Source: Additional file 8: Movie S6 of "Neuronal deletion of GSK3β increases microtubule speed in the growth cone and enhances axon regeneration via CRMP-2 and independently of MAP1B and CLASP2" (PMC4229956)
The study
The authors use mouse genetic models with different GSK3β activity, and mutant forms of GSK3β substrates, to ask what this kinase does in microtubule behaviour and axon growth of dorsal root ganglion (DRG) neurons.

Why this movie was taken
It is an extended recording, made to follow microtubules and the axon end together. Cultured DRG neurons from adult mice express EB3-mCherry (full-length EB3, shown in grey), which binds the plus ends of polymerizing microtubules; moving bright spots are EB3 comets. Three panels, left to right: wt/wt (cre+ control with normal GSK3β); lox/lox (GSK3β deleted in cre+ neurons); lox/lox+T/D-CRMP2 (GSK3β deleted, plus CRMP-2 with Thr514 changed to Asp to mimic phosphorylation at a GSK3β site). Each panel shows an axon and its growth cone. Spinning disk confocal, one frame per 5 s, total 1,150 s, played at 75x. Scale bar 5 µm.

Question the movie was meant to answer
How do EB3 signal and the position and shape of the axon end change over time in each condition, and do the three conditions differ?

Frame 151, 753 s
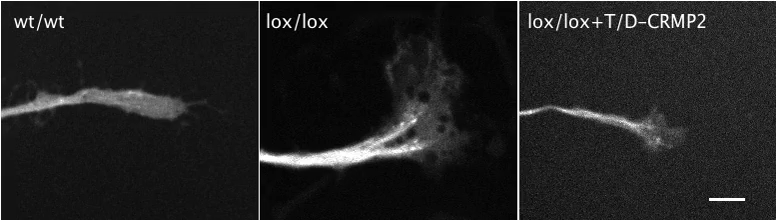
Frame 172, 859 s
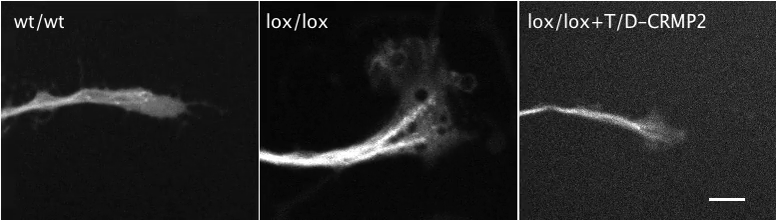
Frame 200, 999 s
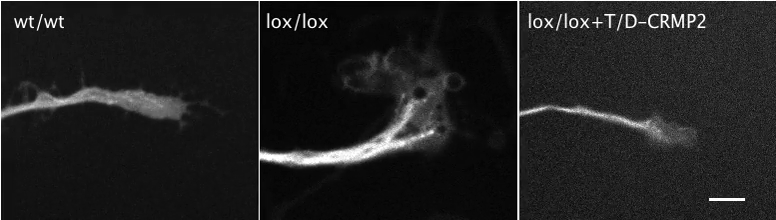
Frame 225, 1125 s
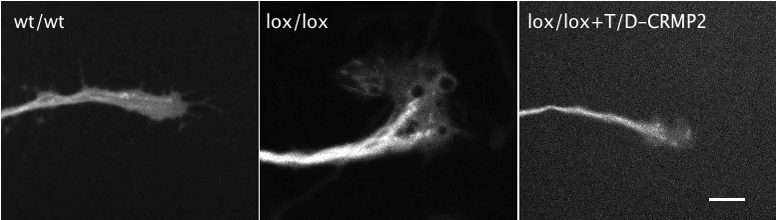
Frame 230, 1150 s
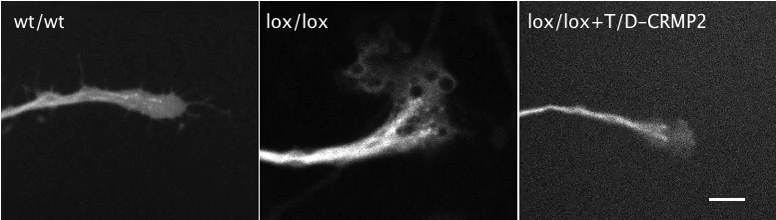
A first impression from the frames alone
A looped process closes into a bright-rimmed ring that survives to the end and drifts toward the cone centre. Seen: a thin process at the cone edge loops at about 788 s and is a closed ring with a background-dark interior by 819-859 s. The ring is still present at 1150 s. Against the 5 µm bar it moves inward by roughly 3-4 µm over about 360 s (about 0.6 µm/min), while the large EB3-free hole moves much less. Its rim first protrudes outside the cone and is later partly embedded in cone cytoplasm. Inference: an endocytic cup or membrane loop is being internalized and carried rearward, possibly by retrograde actin flow. Known: growth-cone ruffles can take up membrane in bulk. The notes report the closure but not the persistence or the inward drift. Edge retraction around a fixed loop remains an alternative.

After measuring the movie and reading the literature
A growth cone flap curls into a ring
At the tip of one regrowing nerve fibre lacking the enzyme GSK3β, a thin membrane flap curled into a ring about 2 micrometres wide that lasted and was drawn back to the fibre tip over about six minutes; it looks like the start of a gulp of outside fluid, but sealing was not shown.

Two tests that the uptake reading needs are missing: there is no fluid tracer or depth data to show that the ring is sealed, and no second readable GSK3β-null cone. A substitute test, lumen brightness, came out uninformative. What follows concerns one ring in one cone.

Growth cones fold and reabsorb their thin edges, and folded edges can trap fluid. The observation itself holds. At 778-783 s a thin flap pushes out from the far edge of the GSK3β-deleted cone and shows a bright rim. By 788 s the rim is a small loop, and by about 824 s a round ring, so 'flap' fits better than 'thin process'. It is 2.0-2.3 µm across and persists to the last frame. It moves inward 3.2-3.4 µm at about 0.66 µm/min, while the cone edge moves 0.6-0.9 µm, the large hole about 1 µm and a background fibre not at all. Drift and an edge retracting around a fixed loop are ruled out.

What the ring is remains inference. Its interior is brighter than a flat-ring model predicts, which first suggested a hollow ball. However, the early, probably open loop shows a similar excess (18-33% of rim contrast, later 24-32%), and open gaps in the wt/wt cone also read above background. The rim can be followed all round but is thin at the top, and its outer side still borders free space at the end. For a vacuole speak the rounding, the constant size for over five minutes, and a persistent hole that forms near the ruffling sheet of the same cone. I put a macropinosome-like vacuole at about 60% and an unsealed loop at about 28%.

Rearward transport by actin flow is untested. The ring's stalk shortens as it moves, so reabsorption of the protrusion is enough.

No such ring was seen in four other movies (0 of 4), of which one panel is GSK3β-null and barely readable. An automatic hole count did not separate the genotypes cleanly and missed the ring itself. Nothing can be said about the role of GSK3β.

The source paper shows the finished ring, unmarked, in Figure S3; the passages searched do not mention it, nor do Figures 5-8 show it. Membrane uptake at ruffling growth-cone margins is known (PMC3337222), as are growth-cone macropinosomes. What is left as new is one filmed sequence. Dextran-filled rings per cone in control and deleted neurons, with and without EIPA, would decide.

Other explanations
1. Open loop of a folded flap lying flat, never sealed: about 28%. FOR: starts as an open veil; lumen brightness does not change clearly between early loop and late ring, and the top rim is thin. AGAINST: rounds up and holds its diameter for 5 min.
2. Bleb or blister with an internal cavity in a stressed cone: about 10%. FOR: several other loops and holes in the same cone. AGAINST: begins as a rimmed flap, not a round filled bleb.
3. Cone edge retracting around a fixed loop: about 1%. AGAINST: ring 3.2-3.4 µm, edge 0.6-0.9 µm.
4. Drift or splicing: under 1%. AGAINST: background fibre 0 px, no duplicate frames.
Separate question, untested: whether GSK3β loss causes it (1 cone with a ring, no replicate).

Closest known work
Nearest opened: PMC3337222 (by keyword), live membrane retrieval in spinal-neuron growth cones. Same: uptake at ruffling lateral lamellipodial margins and where extensions touch themselves, proposed to drive reabsorption of filopodia and lamellipodia. Differs: small vesicles or long tubules seen with membrane dye.
PMC10565356 (by keyword). Same: large macropinosomes in growth cones; it cites Jurney 2002, Kabayama 2009 and others for macropinocytosis in DRG, retinal and commissural cones. Differs: Netrin-1-induced, cerebellar neurons, fixed dextran assays.
PMC10615368 (by keyword): cites Albrecht 2020 (not opened), 'GSK3 Inhibits Macropinocytosis and Lysosomal activity...'. Same: low GSK3 and uptake. Differs: cell lines and Xenopus, not neurons.
PMC11139033 (abstract only): GSK3 inhibitors increase macropinocytosis in colon carcinoma.
PMC2748960 (Kolpak 2009): tried, not available.
Left as new: one filmed sequence, flap to lasting 2 µm ring to inward movement, in one unstimulated GSK3β-null adult DRG cone.

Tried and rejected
Lumen brightness as proof of a closed hollow shell: suggested by a check, withdrawn after the open-loop control in a check.
Edge retraction around a fixed loop: rejected. Drift: rejected by the background fibre; the 4-5 px readings of the 'debris' patch in the same call were set aside because that crop overlaps the changing cone margin.
Centroid tracker in a check lost the ring; its speeds and rim values are discarded. A check failed; a check crashed after printing the values used here.
Hole detector: found visible lox/lox holes (frames 3-193, 78-228, 123-228) but did not list the marginal ring, and gave 4 long tracks in wt/wt, 2 in T/D and 2 in the S2 T/D panel against 7 in lox/lox. Those I checked by eye in wt/wt look like margin gaps; the others were not checked one by one. Its counts therefore do not support a genotype difference. It was run only on the main movie, S2 and S4.

